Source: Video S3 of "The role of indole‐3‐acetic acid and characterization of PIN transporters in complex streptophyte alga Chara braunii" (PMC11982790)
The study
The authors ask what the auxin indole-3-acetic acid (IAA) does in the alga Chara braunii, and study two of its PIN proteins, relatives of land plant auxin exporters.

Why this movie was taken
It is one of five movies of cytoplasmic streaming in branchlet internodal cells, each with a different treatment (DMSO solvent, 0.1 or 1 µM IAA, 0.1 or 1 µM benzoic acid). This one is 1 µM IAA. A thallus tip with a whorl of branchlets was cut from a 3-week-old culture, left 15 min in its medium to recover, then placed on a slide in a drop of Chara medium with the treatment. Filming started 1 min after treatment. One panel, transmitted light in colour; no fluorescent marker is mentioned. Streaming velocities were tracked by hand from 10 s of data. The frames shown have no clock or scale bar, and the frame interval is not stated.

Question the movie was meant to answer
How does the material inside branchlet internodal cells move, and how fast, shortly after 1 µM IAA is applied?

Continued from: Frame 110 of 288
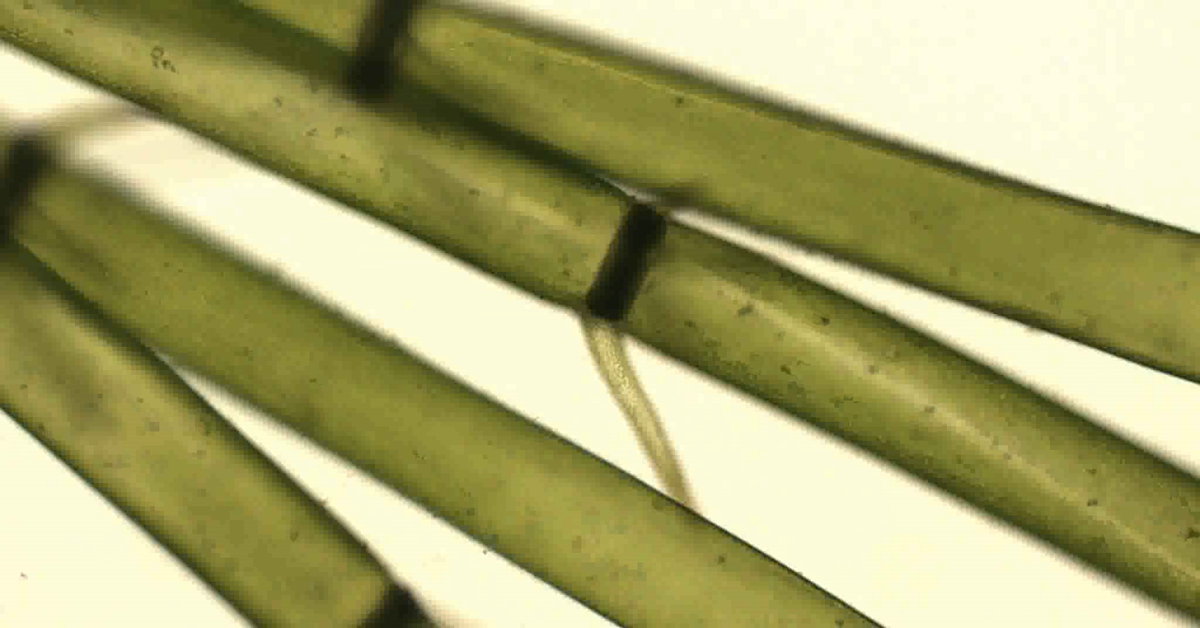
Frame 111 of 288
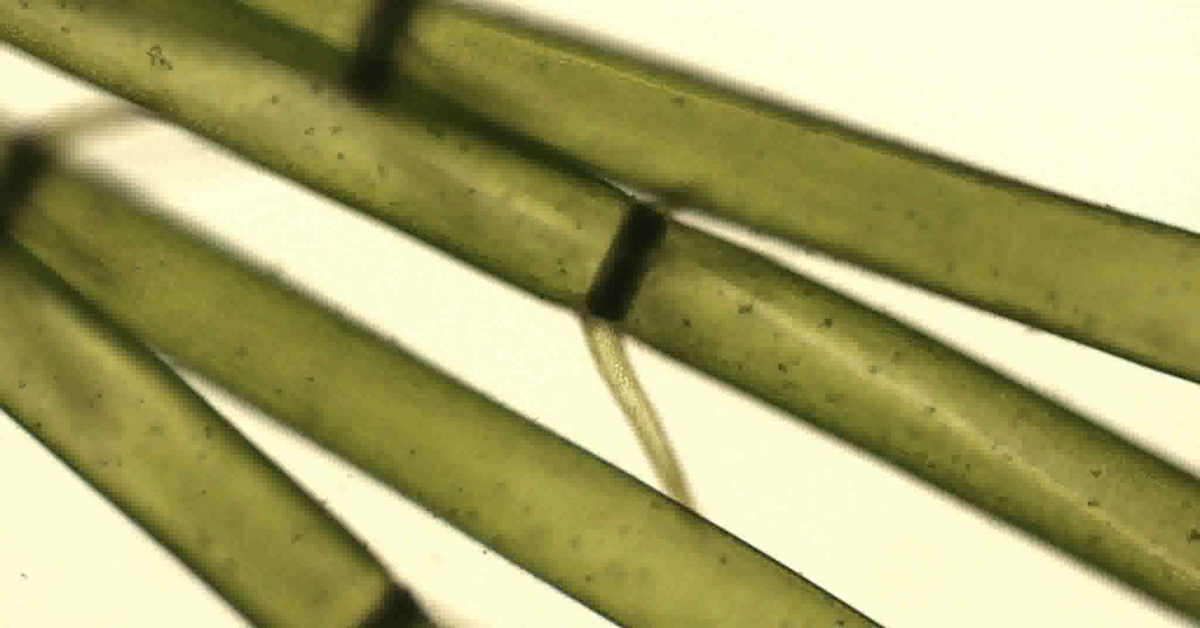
Streaming continues without any visible change of course, advancing only slightly in this single step. In the branchlet beside the central one, a pair of inclusions and several others farther from the node all edge toward it, while two specks attached to the outside of the walls stay exactly in place, so the endoplasm moves and the cell does not. In the central internode, an inclusion on the far flank edges away from the node and one on the neutral line holds still, which fits drag from a myosin-driven stream that falls off toward the strip between the two arms. These shifts are too small to give a speed or show an IAA effect.

Faint inclusions that had faded are distinct again as the compressed video refreshes, near where they were expected. This supports the earlier reading that they had not broken down. Walls, nodes and the bract cell hold their places, with no sign of turgor loss.

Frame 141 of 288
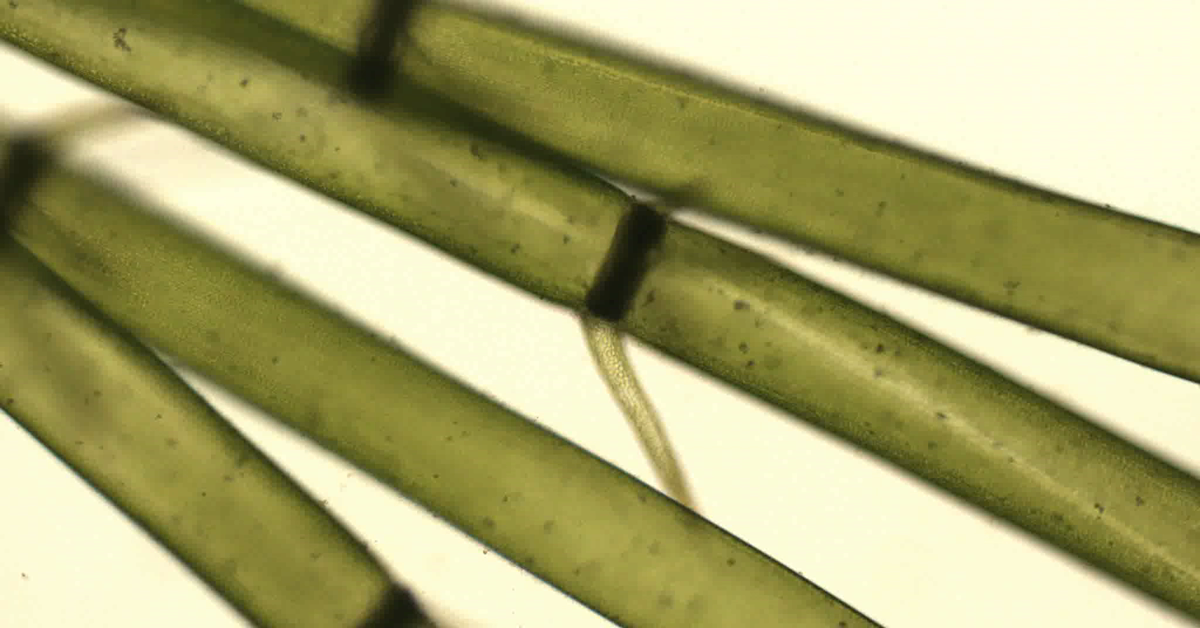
Streaming continues at an even pace, with no stutter, pause or reversal. That fits many myosin motors working together to drag the endoplasm smoothly.

On the central internode's far flank, one inclusion below the node moves steadily away from it. A cluster farther along the same arm covers only about five-sixths of that distance. It rides no closer to the pale stripe, so its lag more likely reflects its size or depth than drag near the neutral line. Inclusions on the stripe itself cover only about a tenth to a sixth as far, which does support a shear zone between opposed streams. Several inclusions on the bract-cell flank shift toward the node.

Above the node, the cluster and its neighbours keep moving away from it. In the adjacent branchlet, the diffuse mass and a speck farther up travel nearly equal distances toward their node, past wall-attached specks that stay fixed, so that stream is coherent along its length.

Choosing different inclusions could therefore mimic a modest IAA effect, so velocity comparisons need particles from equivalent parts of the stream.

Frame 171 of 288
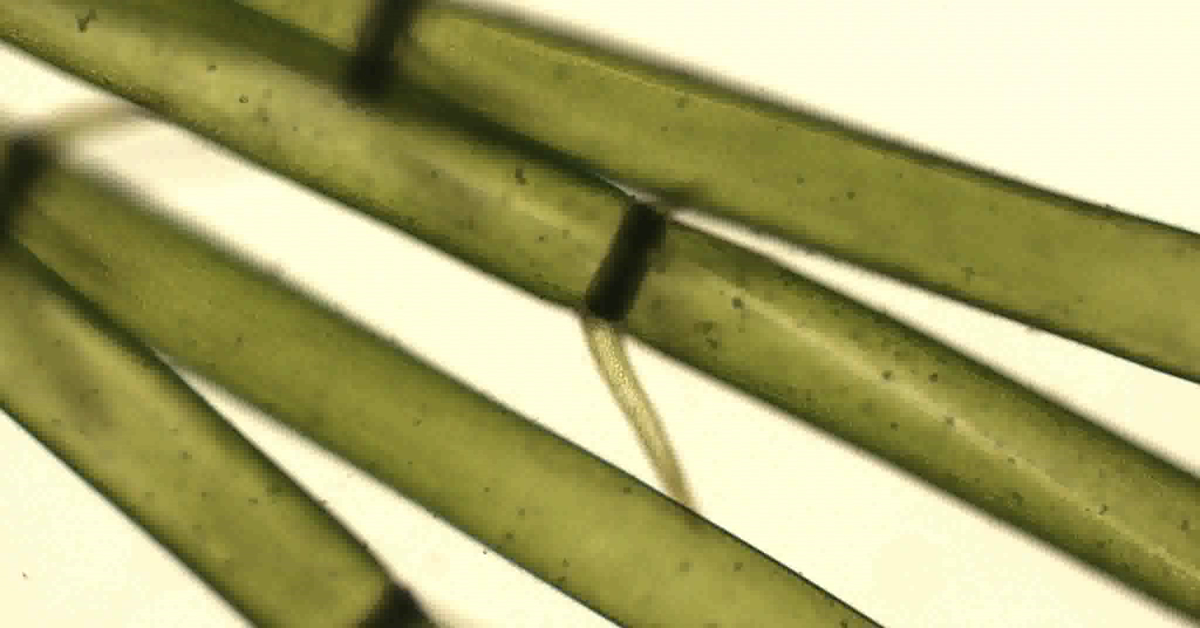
The endoplasm below the central node visibly rounds the end of its cell: an inclusion that came down the bract-cell flank slides across beside the end wall and passes the cell's midline toward the far flank. Myosin on actin bundles that curve around the cell end probably hauls it into the returning arm.

The giant cell above the node now shows both arms of its circuit. A cluster near its far wall is carried toward the node while inclusions on the bract-cell flank keep moving away. Earlier notes had caught only the outgoing arm. On each flank, the flow runs the same way in the cells above and below the node, so endoplasm arrives on one side of the node opposite endoplasm leaving. In other characeans, chloride transfer between internodes rises with streaming speed in the supplying cell (PMC4958633), so such streams help feed plasmodesmata; nothing is seen crossing here.

Below the node, a far-flank inclusion starts level with one on the neutral line and ends well ahead, covering about seven times its distance in almost equal steps. That fits myosin driving the stream steadily and the neutral strip being only dragged.

In the adjacent branchlet, one inclusion pulls ahead of another in the same arm, so my "coherent" stream still carries particles at different speeds. No stall appears under IAA.

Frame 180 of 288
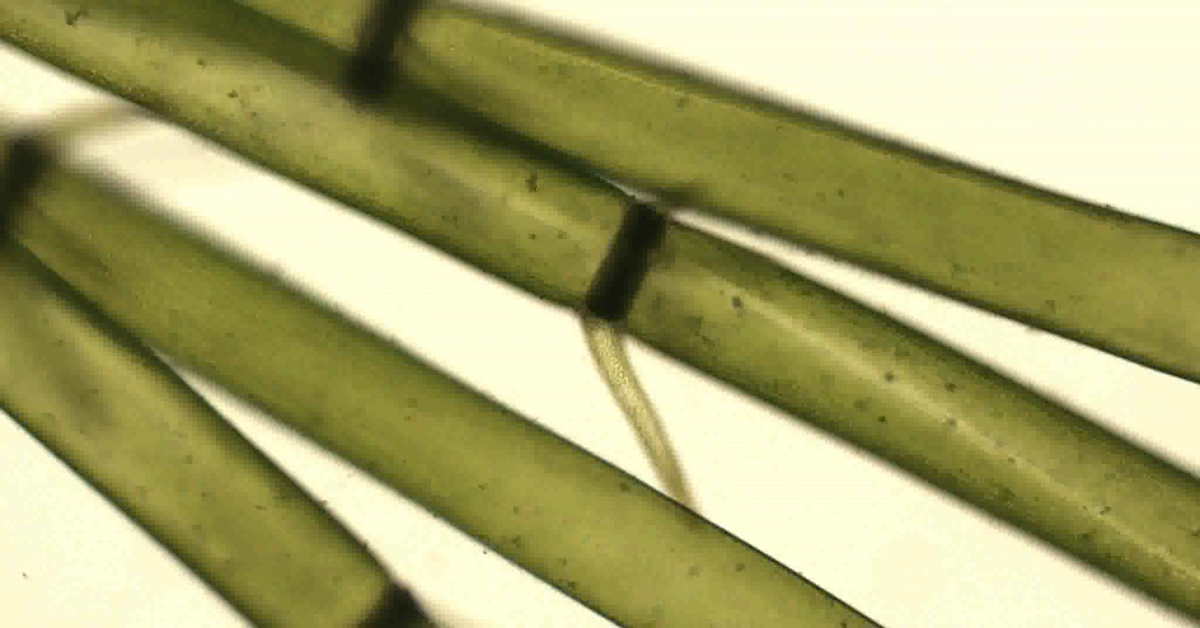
Streaming keeps its even pace. In the central internode below the node, an inclusion on the far flank is carried away from the node in small, regular steps, while one on the bract-cell flank moves toward it. The second covers only about two-thirds of the distance, so the balanced travel I described at frame 80 does not hold for every pair of particles. This one probably rides deeper in the endoplasm or farther from the fastest lane, so it is weak evidence for slower myosin on that side. Inclusions on the neutral line barely move.

The clump nearest the node on the bract-cell flank edges closer to it and grows less distinct. It may be changing depth as it nears the end turn, though compression could also soften it.

Above the node, the far-wall cluster continues toward it and bract-flank inclusions move away, so that cell's loop persists. Neither central cell slows or arrests under IAA, but this interval alone cannot reveal a modest change in speed.

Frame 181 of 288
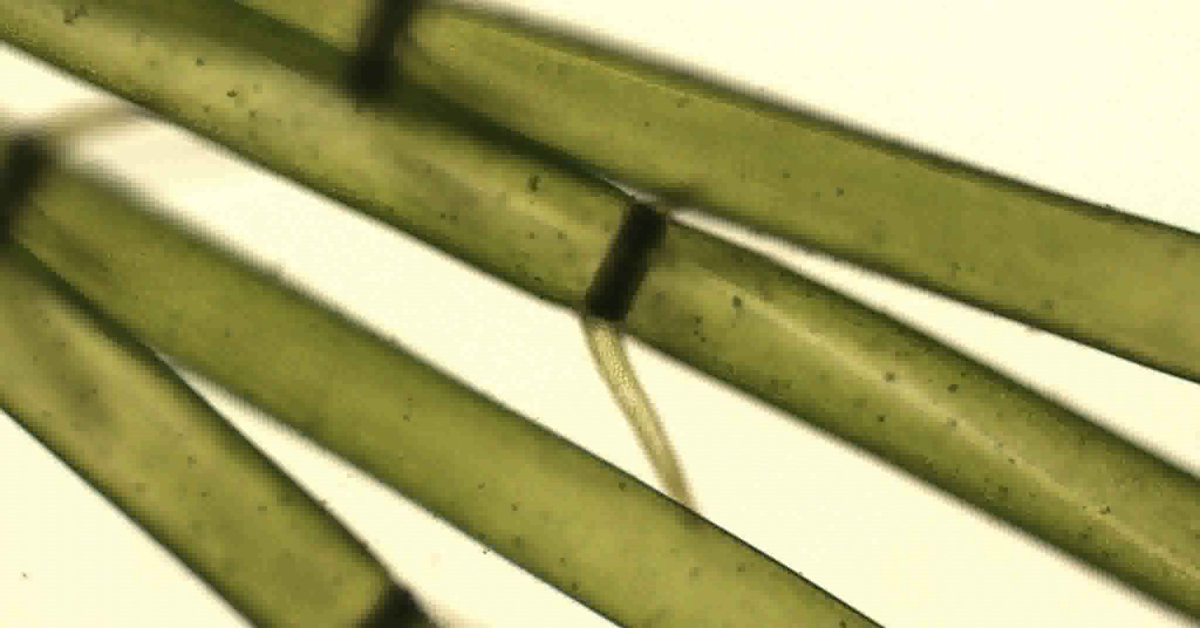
The streaming system changed little over this single step. In the branchlet on the bract-cell side, two inclusions edge toward that cell's node, continuing the myosin-driven direction seen earlier. In the central internode, the inclusion nearest the node on the neutral line stays exactly in place and one on the bract-cell flank shifts toward the node by barely a detectable amount. These shifts fit weak drag between opposed streams, but are too small to give a speed or show an IAA effect.

The clump near the node on the bract-cell flank now resolves into at least three separate inclusions, just as detail sharpens in all the cells with a compression refresh. Its softening at frame 180 was therefore probably an imaging effect, and my suggestion that it was changing depth near the end turn loses its support. The group has not visibly begun to cross to the other arm. Walls, node and bract cell hold their shape, with no sign of turgor loss.

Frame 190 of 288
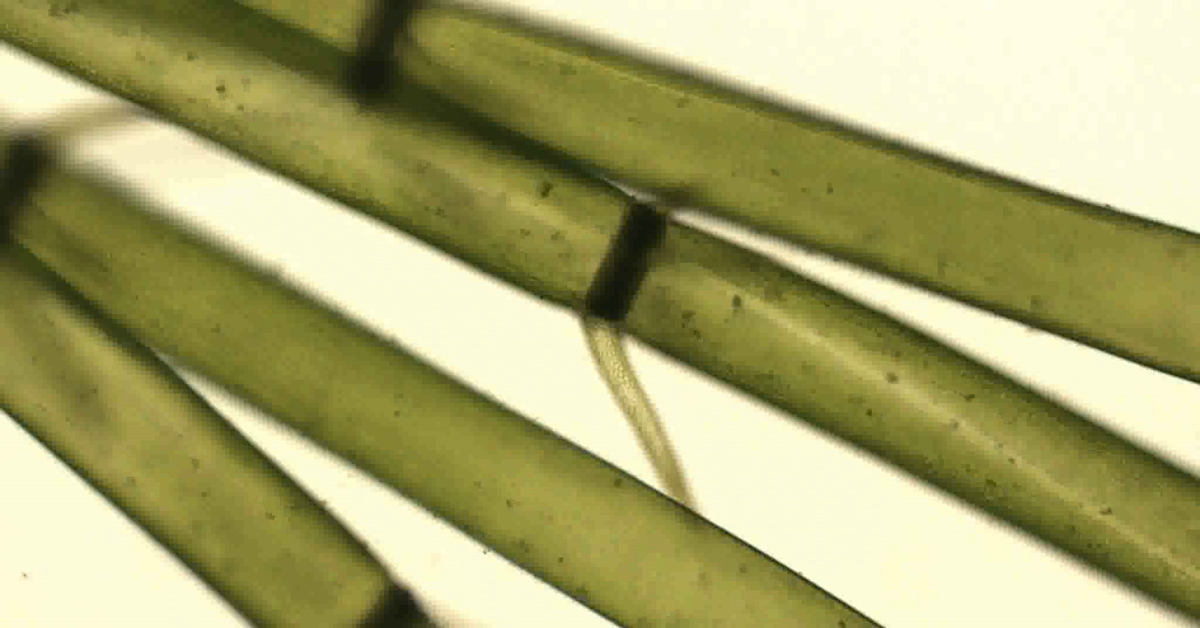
The internode above the central node is circulating in balance: the far-wall cluster is carried toward the node while a cluster on the bract-cell flank moves away from it by nearly the same distance. This suggests that myosin drives both arms about equally. It also supports particle position, rather than weaker motors, as the cause of the unequal pair seen below the node at frame 180.

Below the node, the far-flank inclusion advances in small, even steps, many times farther than the inclusion near it on the neutral line. In the adjacent branchlet, two inclusions near the wall travel toward that cell's node, past fixed wall specks, by nearly the same amount as the central streams. Separate cells, each with its own closed loop, therefore run at similar speeds, probably because they share the same motor and conditions.

Nothing stalls or surges under IAA. Equal speeds would also be expected if every cell responded alike, so this agreement cannot replace the solvent control.

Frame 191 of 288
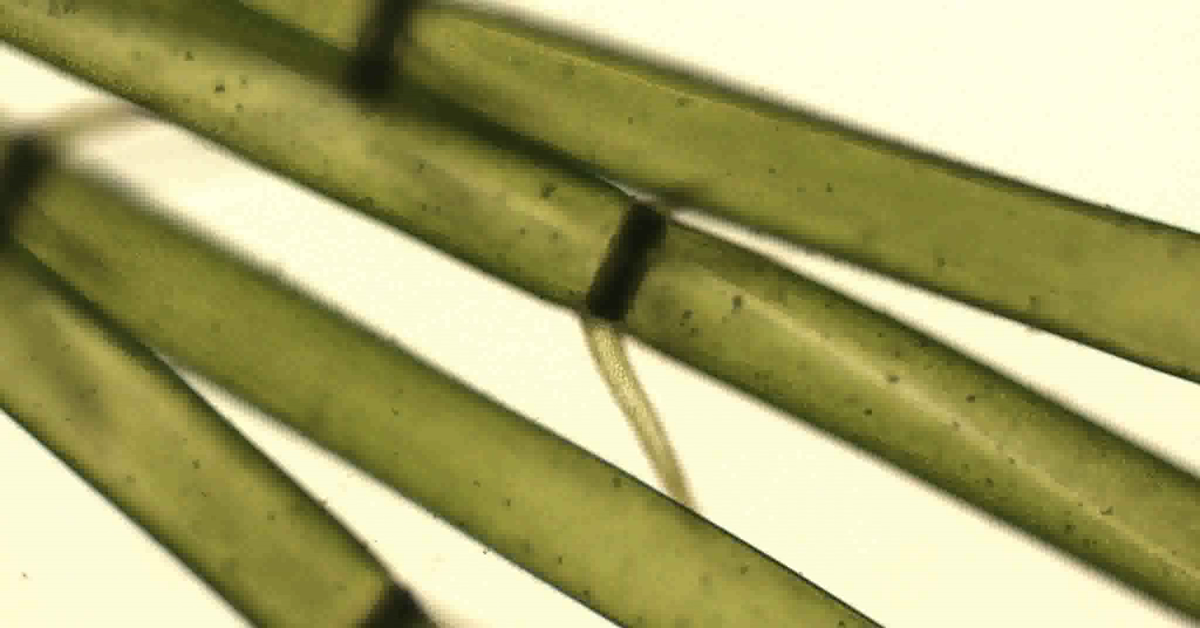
The streaming system did not visibly change over this single step. In the central internode below the node, an inclusion beside the pale stripe and another farther along the far flank each shift away from the node by a barely detectable amount. That is the direction in which myosin has been carrying this arm, but it is too small a shift to compare their speeds. In the adjacent branchlet, the diffuse mass near the wall may edge toward its node, while a speck on the outer wall stays fixed.

Several inclusions sharpen at once across separate cells, including the group near the node on the bract-cell flank. This is a compression refresh, so they are not new vesicles or aggregates formed under IAA. Walls, nodes and bract cell keep their shape, with no sign of turgor loss. The step shows no abrupt displacement, but cannot reveal a brief pause or a modest IAA effect.

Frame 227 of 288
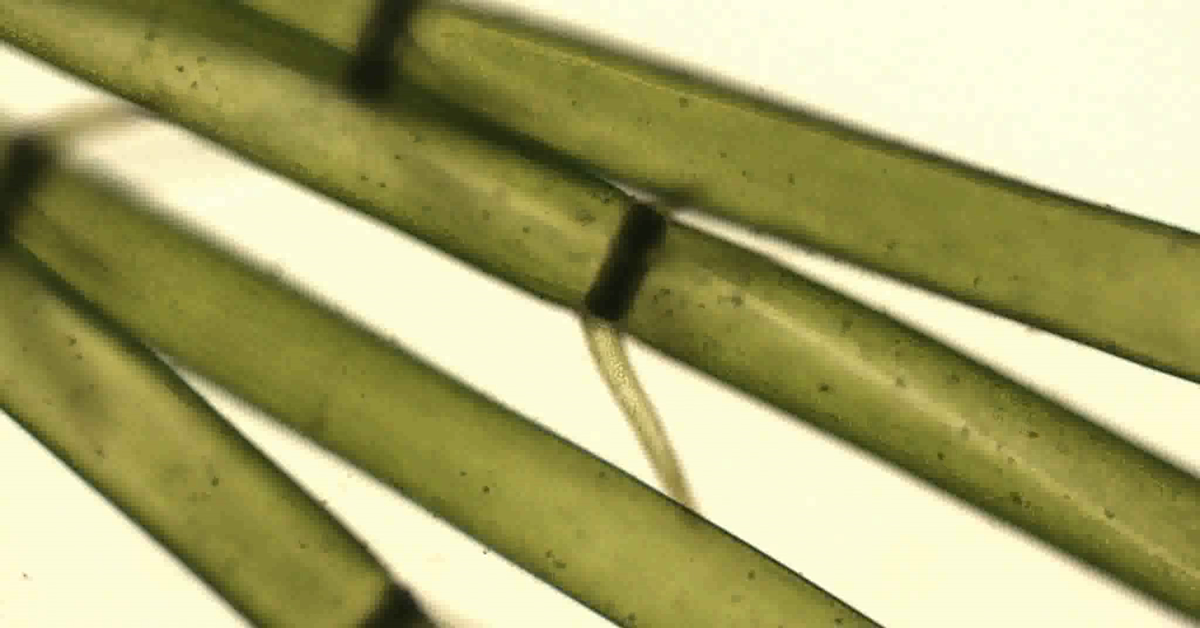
The central internode below the node keeps both arms of its loop running, the far arm somewhat faster: an inclusion on the far flank is carried steadily away from the node while those on the bract-cell flank return about two-thirds to four-fifths as far per step. The clump nearest the node is entering the end turn. Its leading inclusion advances only a little over half as far as the bract-flank inclusion behind it, and at the same time swings toward the far flank, so its course curves along the end wall; it has not yet joined the other arm. Myosin probably follows actin bundles that bend around the cell end. The inclusion at the head of the neutral line stays put, so the cell itself has not shifted.

Above the node, the far-wall cluster moves toward it while bract-flank inclusions move away. In the adjacent branchlet, a pair travels toward its own node past a fixed wall speck, about as far as the central bract-flank inclusions. This supports the similar speeds I inferred at frame 190, although the faster far-flank inclusion shows how much the answer depends on which particle is followed.

Myosin-driven flow shows no arrest or reversal under IAA, but these differences could hide a modest speed effect.

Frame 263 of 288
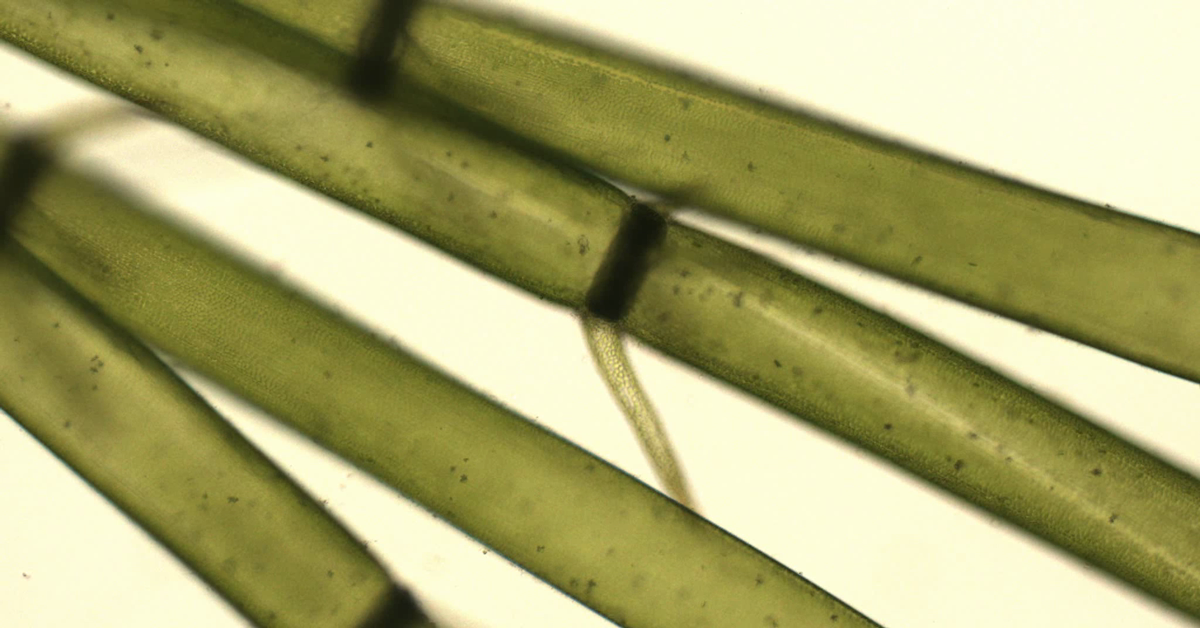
Both giant cells that meet at the central node now turn material around at their ends, in mirror image. Below the node, the leading inclusions of the bract-flank clump sweep across beside the end wall, and the foremost passes to the far-flank side and starts away from the node. Above it, the far-wall cluster reaches the end of its cell, crosses the neutral line and swings onto the bract-cell flank. Myosin on actin bundles that curve around each cell end probably drives both turns. Nothing is seen passing through the node, as expected of separate loops in separate cells.

Along the lower cell, streaming keeps a constant pace. An inclusion cluster on the far flank starts well behind an inclusion on the neutral line and draws level with it, while the bract-flank inclusions travel roughly three-quarters or more as far toward the node. Two on the line creep only about a ninth to a sixth as far, in the far flank's direction, and the one at the head of the line does not move. That supports weak drag there rather than motor failure.

In the branchlet on the side away from the bract cell, inclusions move toward that cell's node while fainter ones along its outer edge move away, so its loop also persists.

Steady rates give no sign of a growing IAA response, but a shift completed before filming would look the same.

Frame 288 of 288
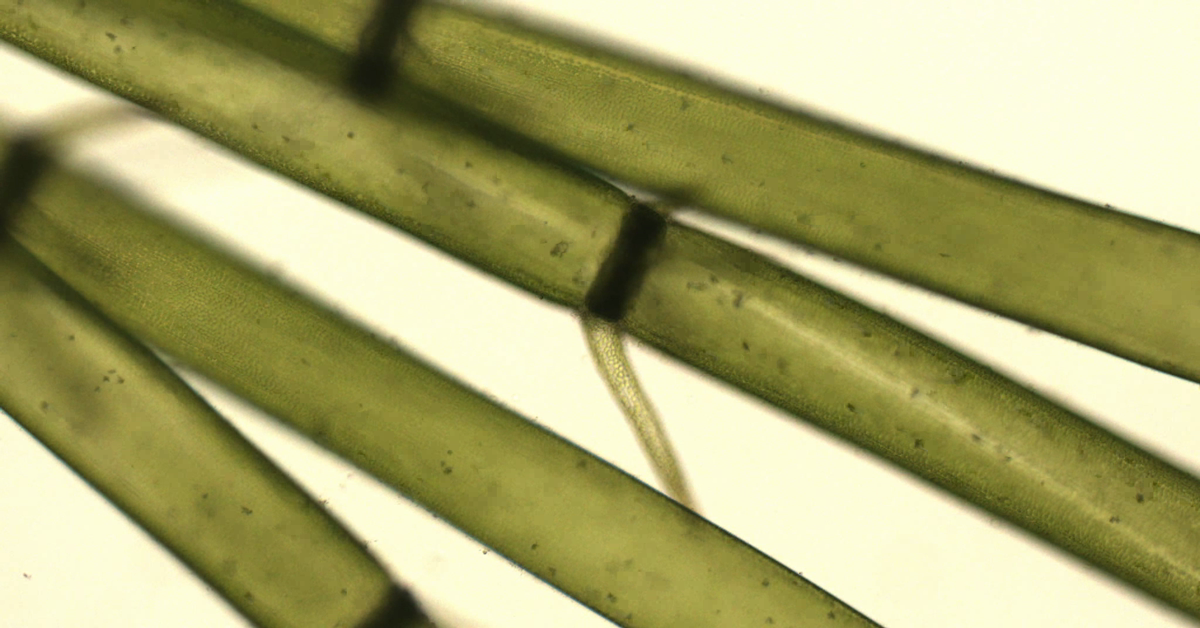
The endoplasm below the central node completes its end turn. The leading inclusion of the group nearest the node, already past the midline, now heads steadily away from the node in the returning arm, while one following it is still drifting across toward the far flank. An inclusion at the head of the neutral line stays fixed, so the cell itself has not shifted. In characeans, actin bundles curve around the cell end, so myosin probably hauls this material from one arm into the other. The inclusions lie close together, so the identity of the follower is somewhat uncertain, but the leader can be followed throughout.

Just above the node, the cluster that came down the far wall moves deeper into the bract-cell flank and away from the node, the mirror image of the turn below. An irregular cluster this large keeps together through the turn, so shear there is not strong enough to pull it apart.

Below, the far-flank inclusion travels steadily, slightly farther than its bract-flank counterparts; the neutral-line one creeps only about a tenth as far. Streaming thus persists to the end under IAA without arrest, but only comparison with the solvent control can reveal a speed effect.

